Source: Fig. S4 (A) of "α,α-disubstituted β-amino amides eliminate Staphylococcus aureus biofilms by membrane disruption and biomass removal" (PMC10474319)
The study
The authors grow Staphylococcus aureus biofilms on glass coupons in a CDC biofilm reactor, place them in a treatment flow cell, and film them by confocal microscopy while a test compound (the peptidomimetic A3), chlorhexidine, penicillin G or plain medium flows over them.

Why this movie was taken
It is the untreated control of the flow-cell series. Strain AH2547 expresses GFP and is stained with calcein red-orange. It receives full-strength tryptic soy broth (with DMSO as vehicle, according to the methods) for 3 h and 3 min; the opening title card says 180 min. Three panels show the same field: left, GFP (green), a large protein inside the cells; middle, the red channel, calcein, a small dye; right, bright field, where biofilm appears dark whether or not it fluoresces. Fading of a dye is meant to report leakage from cells. Each panel has a scale bar (apparently 100 µm) and a small time stamp. The frame interval is not given.

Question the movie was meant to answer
Do green fluorescence, red fluorescence and the bright-field appearance of the biofilm change during about 3 h of medium flow without a test compound, and if so, how and when?

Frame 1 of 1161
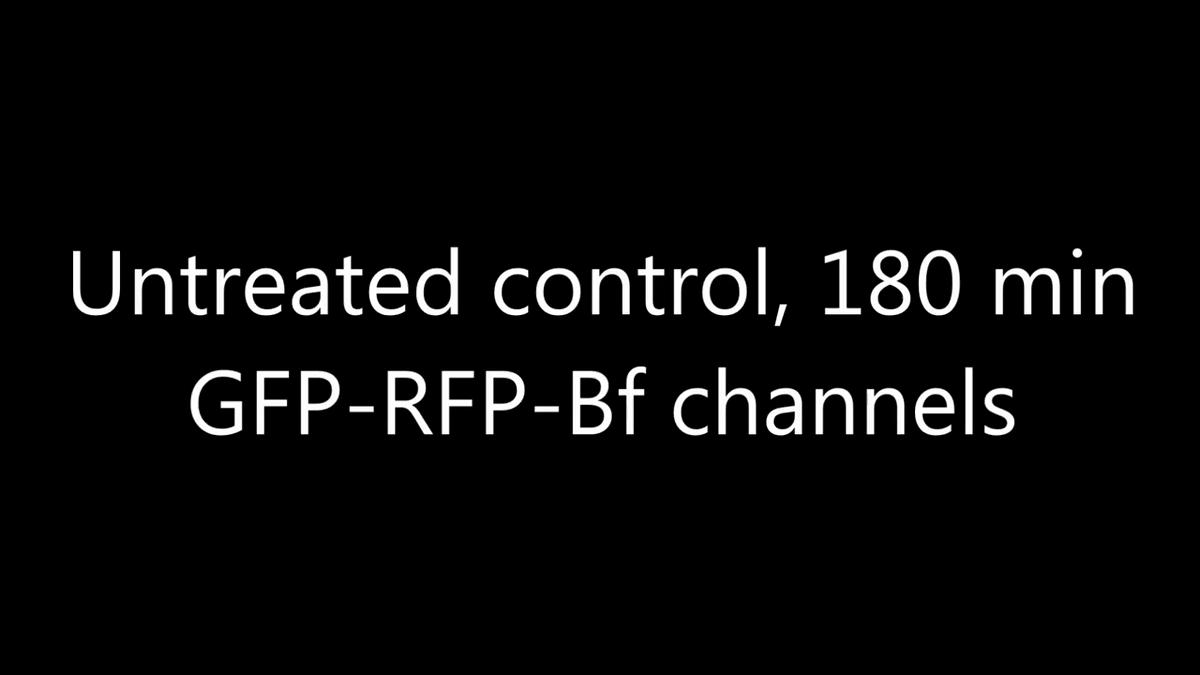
Staphylococcus aureus builds its biofilm as clusters of cocci held to the glass and to each other by a self-made matrix, which in this species generally contains proteins, polysaccharide and extracellular DNA. Flowing tryptic soy broth brings nutrients and carries off wastes, shed cells and leaked molecules, so biomass reflects a balance between growth and detachment.

Two cytoplasmic markers of different size test the cell envelope. GFP, about 27 kDa, is made by the cells and should escape only through large breaches or lysis. Calcein red-orange is far smaller; such dyes are usually loaded as esters that cell esterases trap inside, so modest membrane damage could release it while GFP stays. The "RFP" on the card names the detection channel for this dye, not a second protein. Bright field follows biomass whether or not it fluoresces.

Without a test compound, this control asks what happens anyway. Growth could add GFP while diluting a finite calcein pool, and dye export, slow leakage, bleaching or detachment could also lower signal, so calcein fading alone would not prove membrane injury.

Only the title card, announcing an untreated 180-min run, is visible, so the biofilm's starting structure, staining and integrity cannot yet be judged.

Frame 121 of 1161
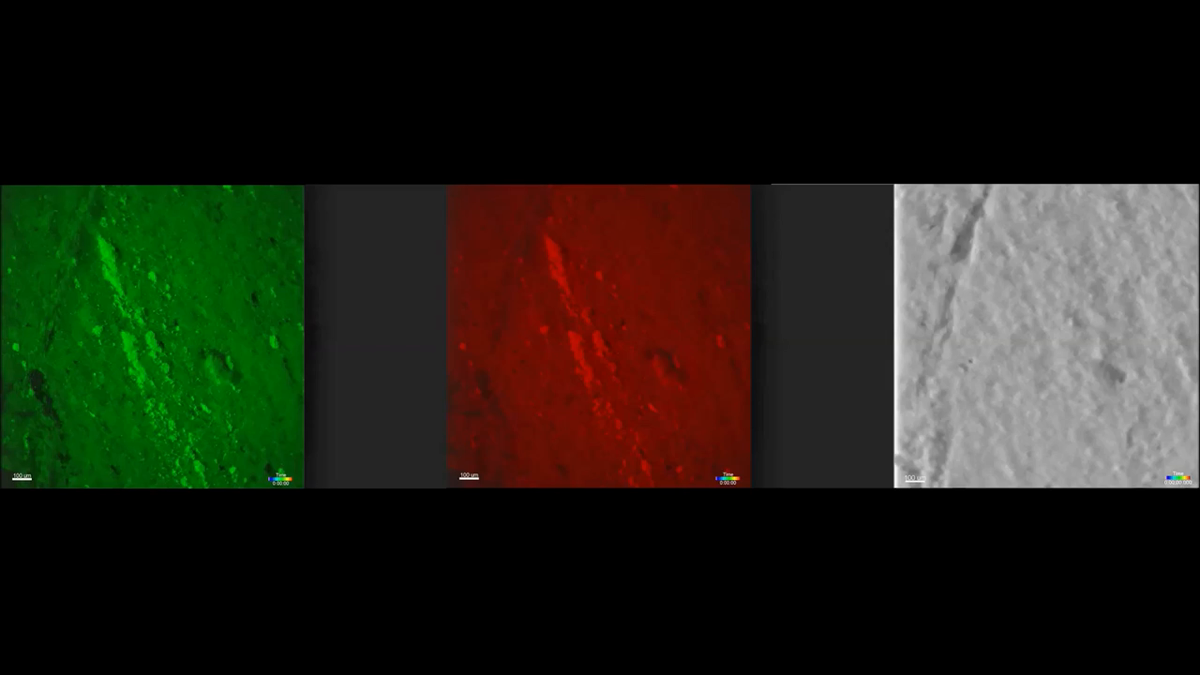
The biofilm enters medium flow as a nearly continuous lawn whose cells hold both markers. The clock appears to read zero, so this is the baseline rather than a response. GFP and calcein mark the same elongated band of clusters and the same smaller aggregates above a dimmer sheet. That overlap suggests many cells have envelopes tight enough to keep even the small dye. Cocci, about 1 µm across, are not resolved here, so each bright spot is probably a cluster of many cells.

The band probably holds more cells in the focal plane, since bright field shows no clearly matching dark stripe; higher marker content per cell is also possible. Bright field instead shows textured growth across the field and a long seam that is dim in fluorescence. One patch is dark in all three channels, so it may be biomass with little marker or out of focus, rather than bare glass. Loss of calcein, GFP or biomass can now be judged against this pattern.

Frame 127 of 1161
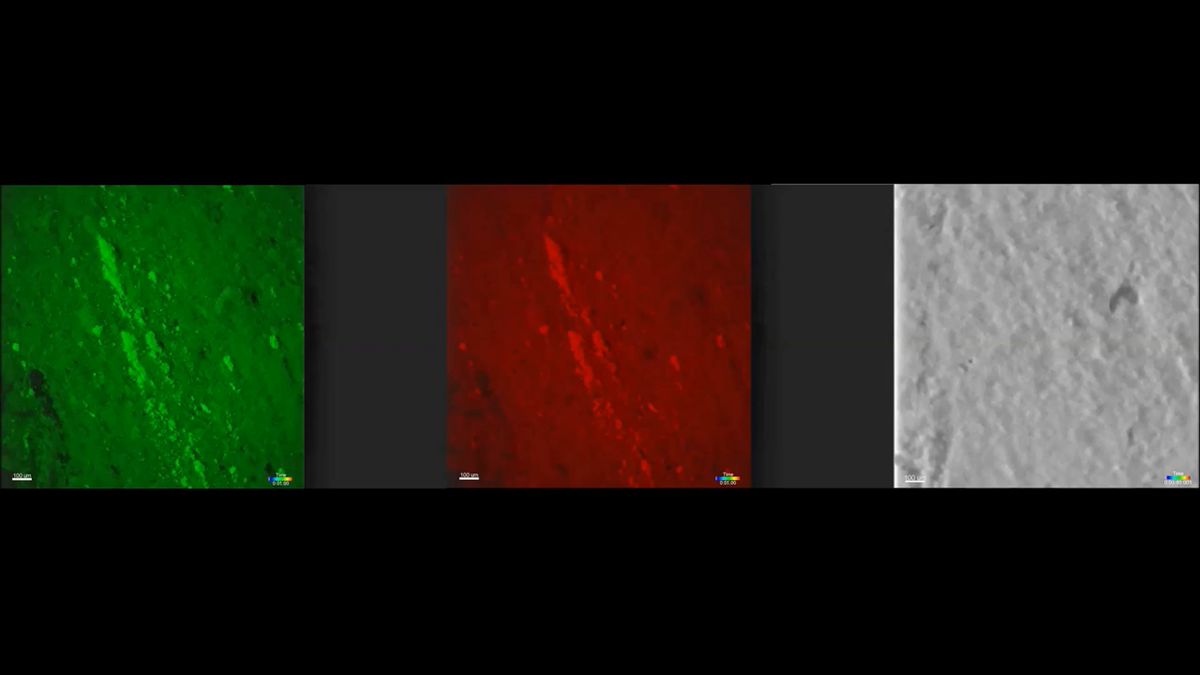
Flow strips and rearranges loosely held material within the first minute, while the firmly attached lawn stays put. The long bright-field seam persists at about 15 s, then is gone by about 45 s, and the GFP and calcein dimming along it lifts too. Intact, marker-bearing biofilm lies where it had been, so the seam was probably a strand lying over the lawn and blocking light, not a crack in it.

The patch dark in all channels also shifts and folds into a hook, exposing a cluster that carries both markers. This corrects my baseline reading: it is a mobile flap, probably biomass snagged or tethered by matrix.

Drag from the medium probably pulled away weakly anchored pieces. Their removal or movement makes local fluorescence rise by unshading, without new GFP synthesis or calcein uptake. The main band and aggregates keep their positions and show no clear loss of either marker, so there is no sign yet of widespread leakage.

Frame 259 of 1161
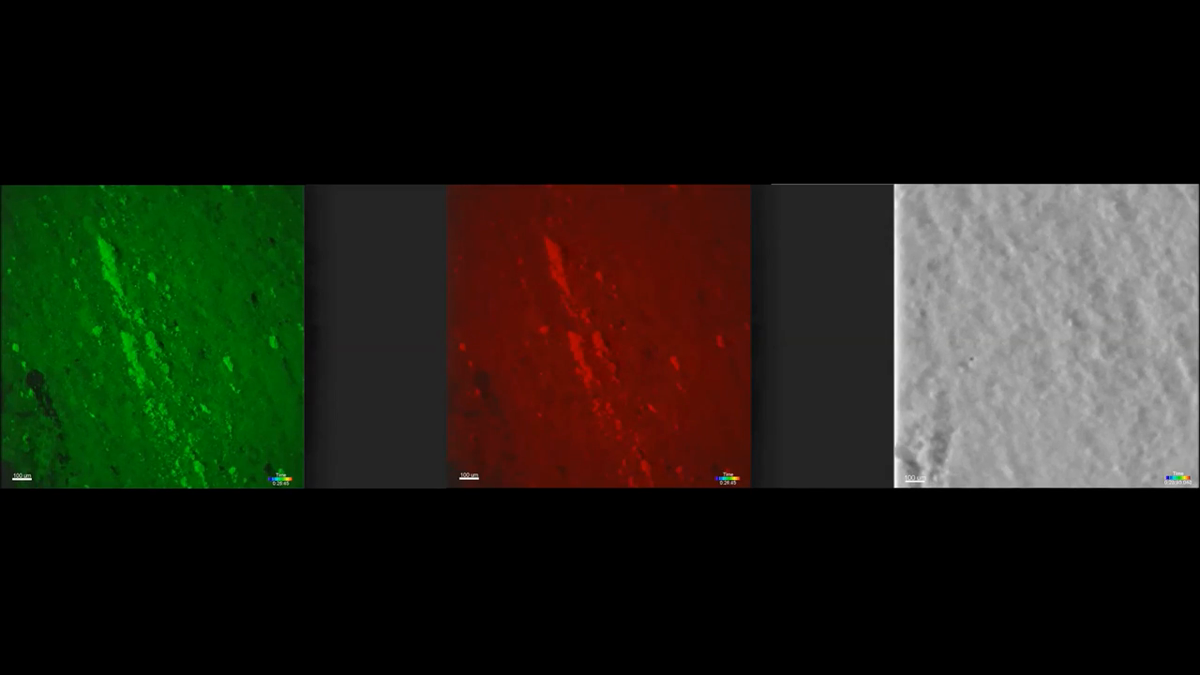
The attached biofilm holds on over roughly the first 25 min of flow, while the thinner lawn begins to lose a little calcein. The dimming is gradual and plainest in the sheet around the clusters, whereas the main band and compact aggregates stay bright and in place. GFP shows no comparable decline, so widespread lysis or large envelope breaches are unlikely.

Calcein could be fading because residual free dye washes out, cells export or slowly leak it, or light bleaches it; growth could also spread it through more biomass. The clusters may resist simply because they contain more dye-bearing cells, or because cells packed inside grow and exchange dye more slowly. A small change in focus or illumination is not excluded.

The hooked flap is gone within the first several minutes, and other dark pieces appear briefly near the opposite edge, as expected for loose biomass carried by flow. Beneath them the bright-field texture persists, with no sign of major detachment.

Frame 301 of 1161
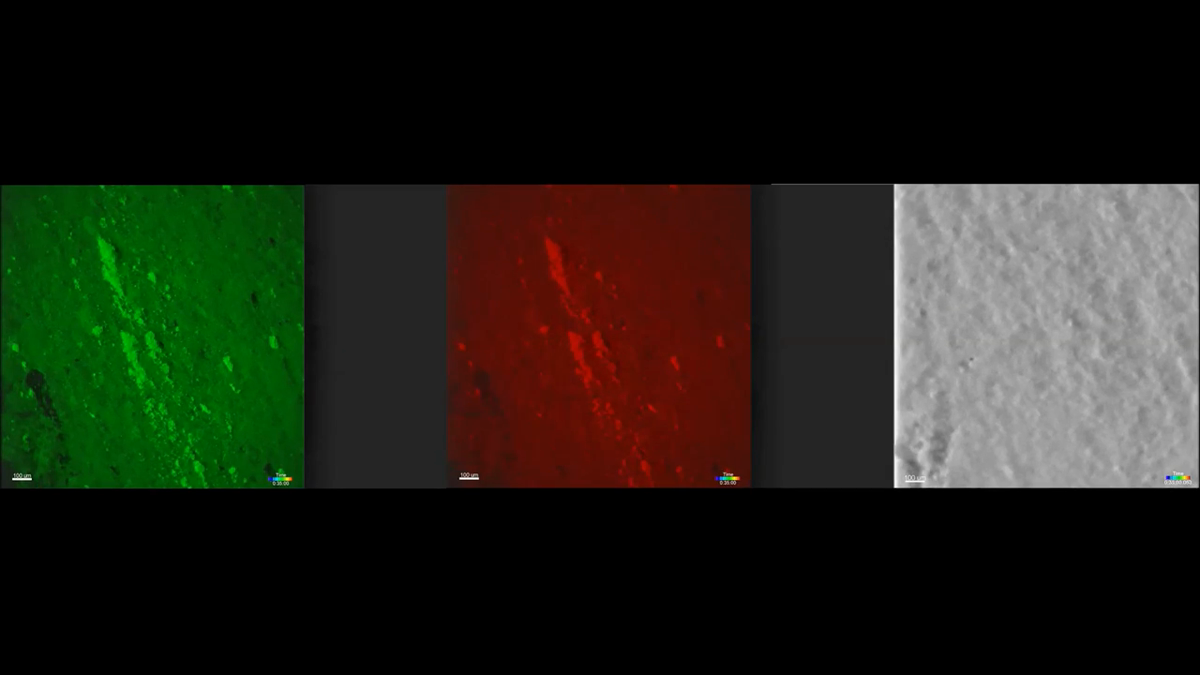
The biofilm stays structurally stable through about the first 35 min of flow. Its cells retain GFP, and the main band and smaller aggregates keep their outlines and positions, so neither widespread lysis nor major detachment is evident. Calcein in the thin sheet keeps falling gradually and is now roughly a fifth below its starting brightness on the display, against about 6% for GFP, while the clusters stay bright. Dye loss is therefore slow, without the abrupt drop that sudden membrane failure across many cells might cause.

The clusters do not visibly enlarge yet. S. aureus in rich broth can double in roughly half an hour when growing freely, but biofilm cells are often slower. Growth may also be hidden by thickening out of the focal plane or balanced by shedding.

Dark material near the edge has been there since the start, unlike the pieces that passed through, and it is probably snagged or tethered by matrix. Its main elongated part carries GFP and calcein too, at roughly 70% of the brightness of the open lawn, so it is marker-bearing biomass rather than an empty object. The most marker-poor region lies beside it.

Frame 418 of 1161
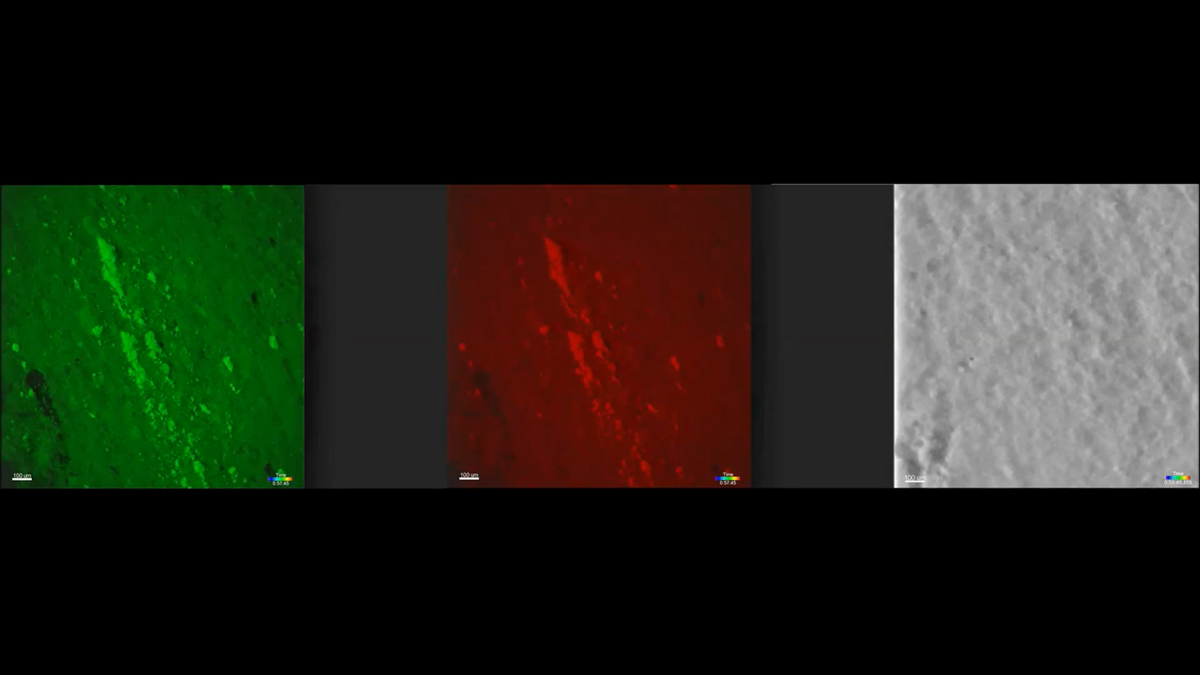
The attached biofilm keeps its structure through almost the first hour of medium flow (the clock appears to read about 58 min), while calcein continues its slow decline. The thin sheet dims a little more and the clusters dim very slightly if at all, with no sudden step and no front spreading across the lawn. That pattern fits gradual dye washout, export, slow leakage or bleaching better than an abrupt, shared membrane failure.

GFP stays in the same band and aggregates, with at most a faint dimming, so the cells are probably not lysing in large numbers. A small drop in both signals could also come from bleaching or focus.

The biofilm neither sheds visible clusters nor spreads: small aggregates hold their positions, and the bright-field texture and lodged dark material persist. Matrix adhesion evidently withstands this flow, and any growth is too slow, too diffuse or too far out of focus to show here.

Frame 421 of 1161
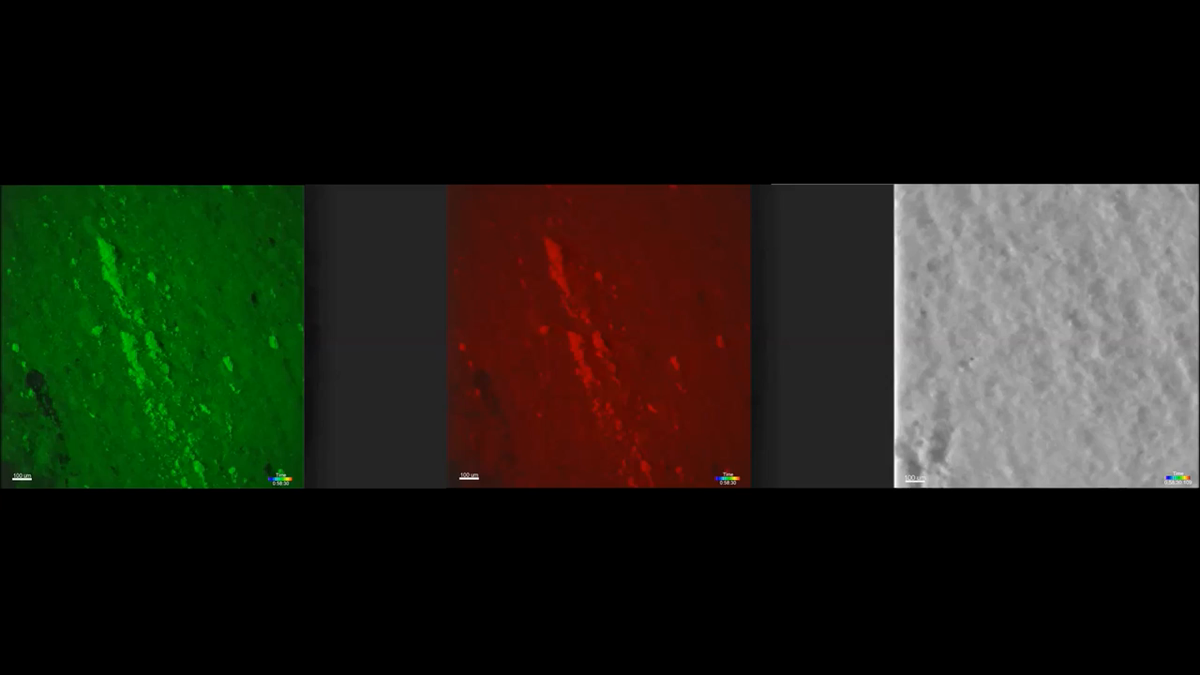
The biofilm did not visibly change over this interval of under a minute (the clock reads about 57:45 to 58:30). Its cells keep GFP and calcein in the same band and aggregates, and small differences in calcein brightness are no larger than the variation between neighbouring frames. Calcein loss is therefore too slow to detect on this timescale, and no abrupt, shared failure of cell envelopes is under way. The matrix also holds the clusters against the flow, with no visible detachment.

The marker-poor region near the edge is distinct from the dark, marker-bearing material lodged beside it, because its rounded end, dim for both GFP and calcein, has no clearly matching dark object in bright field. The biofilm there may be thinner, out of the focal plane or made of cells holding little marker, and these frames cannot separate those possibilities.

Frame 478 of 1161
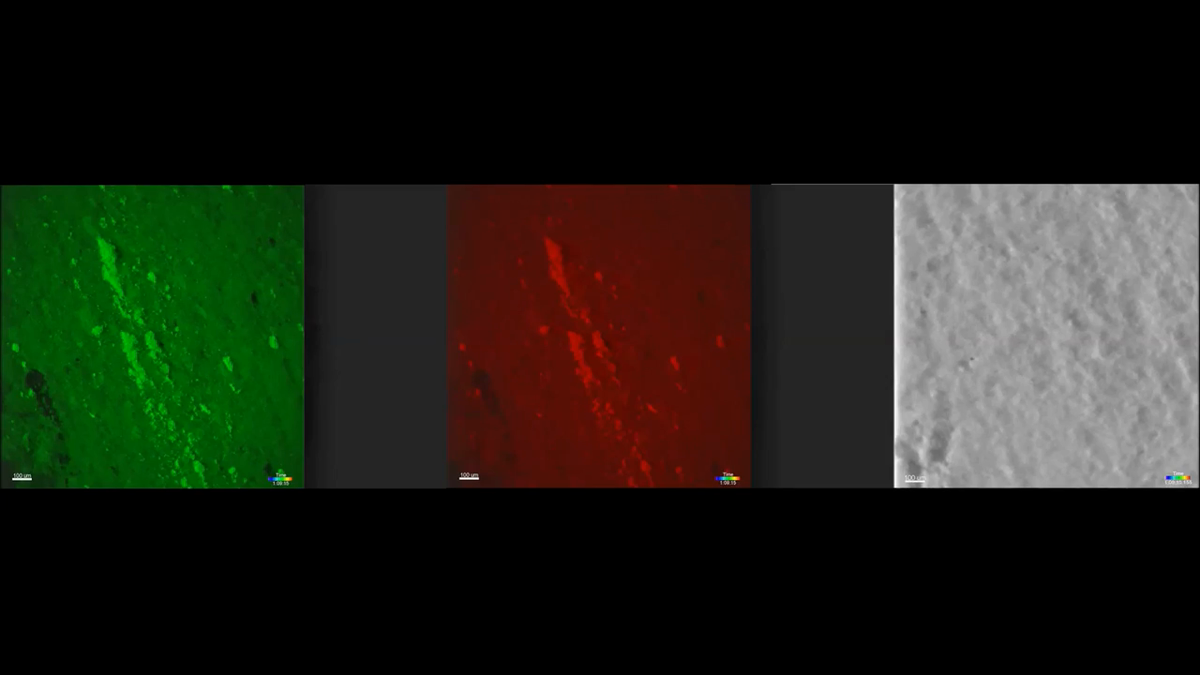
The biofilm stays in the same slow regime as it passes about 1 h 9 min of medium flow. Calcein drops by at most a slight further amount in the thin sheet, while the band and small aggregates remain bright with unchanged outlines. The decline has no step, and no cluster empties ahead of its neighbours, so the cells are not losing their permeability barrier together. Gradual washout, export, slow leakage or bleaching still fits, and this interval cannot rank them.

GFP holds its pattern with no clear drop, which argues against widespread lysis. It does not show that the cells are making new GFP, because the protein is generally stable and existing molecules could sustain the signal.

The clusters neither shed visibly nor expand, and the bright-field texture and lodged dark material persist. Attachment by the matrix therefore still withstands the flow. Any growth is slow, out of focus or balanced by loss too fine to resolve.

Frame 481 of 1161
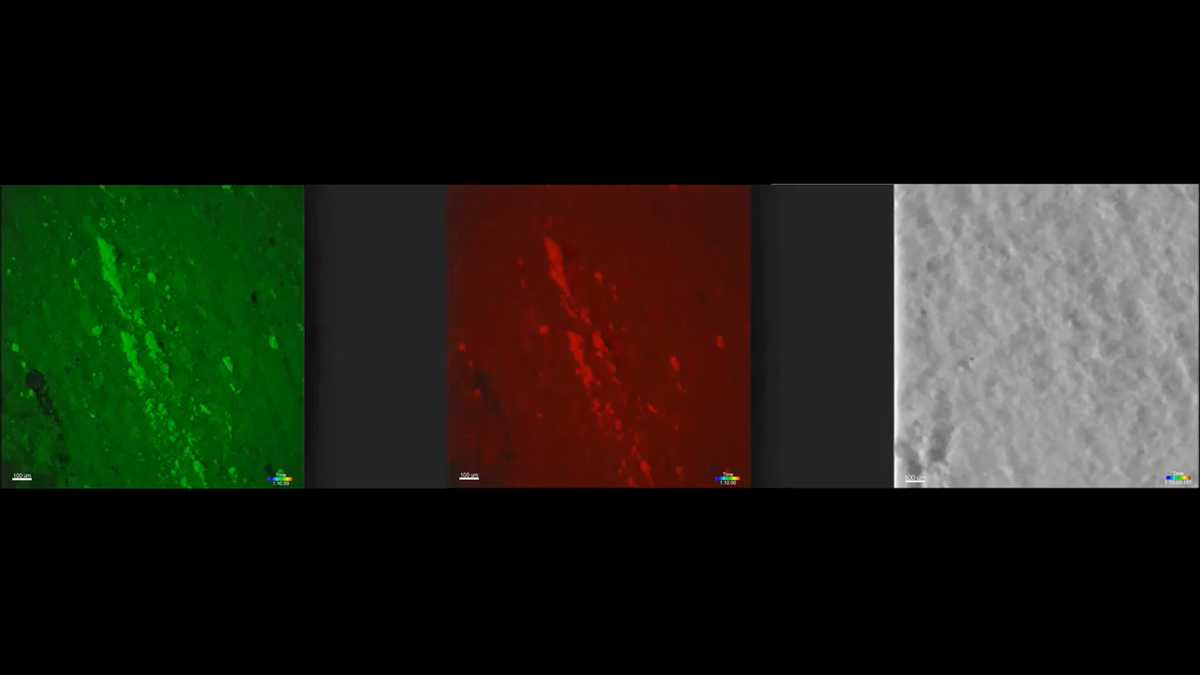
The biofilm did not measurably change over this interval of under a minute (the clock reads about 1:09:15 to 1:10:00). Its cells keep GFP and calcein in the same band and aggregates, and the small shifts in brightness are no larger than the variation between neighbouring frames, so they are not evidence of dye loss. Even small, isolated aggregates, which are probably more exposed to the medium than the middle of the band, hold their calcein without any emptying abruptly. This argues against a burst of membrane failure, although leakage slow enough to need many minutes to show remains possible.

The matrix also keeps every resolvable cluster anchored, and the bright-field texture and lodged material stay in place. Shedding of single cocci, or growth by a small fraction of a doubling, would be too fine to see here, so stability of the clusters does not mean the cells are inactive.

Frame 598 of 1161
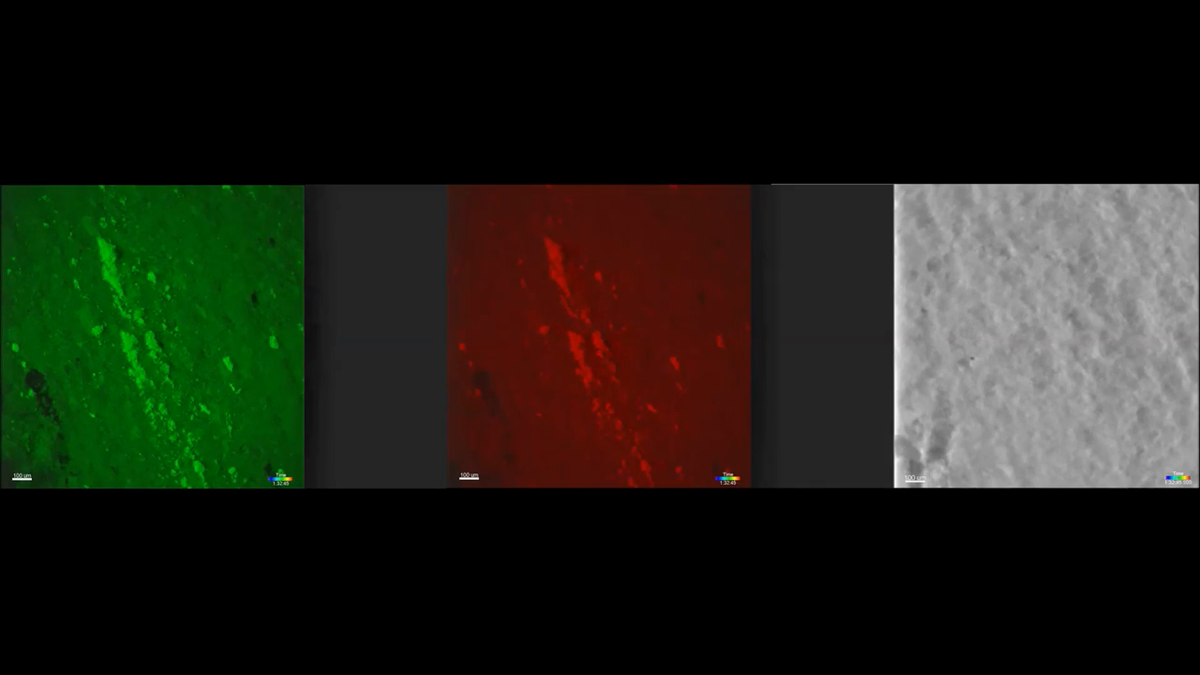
The biofilm passes the halfway point of the run (the clock reads about 1 h 33 min) still anchored and still holding both markers, but its fading now includes GFP. Over about 23 min the thin sheet loses roughly another tenth of its displayed calcein and about 6% of its GFP, without a step. Since the start the losses come to about a third or slightly more for calcein and 15% for GFP. Transmitted light also falls slightly over the whole field.

The clusters, small isolated aggregates included, still stand out above the sheet as strongly as before, so much of the fading belongs to the sheet or to haze lying over everything. If leaking membranes were the main cause, individual clusters would probably empty at different times. A shared cause such as bleaching, focus, illumination or thickening biomass could lower all three signals, while the larger calcein loss may add dye washout, export, dilution by growth or uniform slow leakage.

GFP remains in the same clusters, so their cells are not lysing in large numbers. The matrix also holds: most cluster outlines are unchanged and the lodged material stays put, only slightly larger in bright field. Ninety minutes in rich broth has produced no clear cluster expansion, which suggests slow net growth, or growth balanced by fine shedding or hidden out of focus.

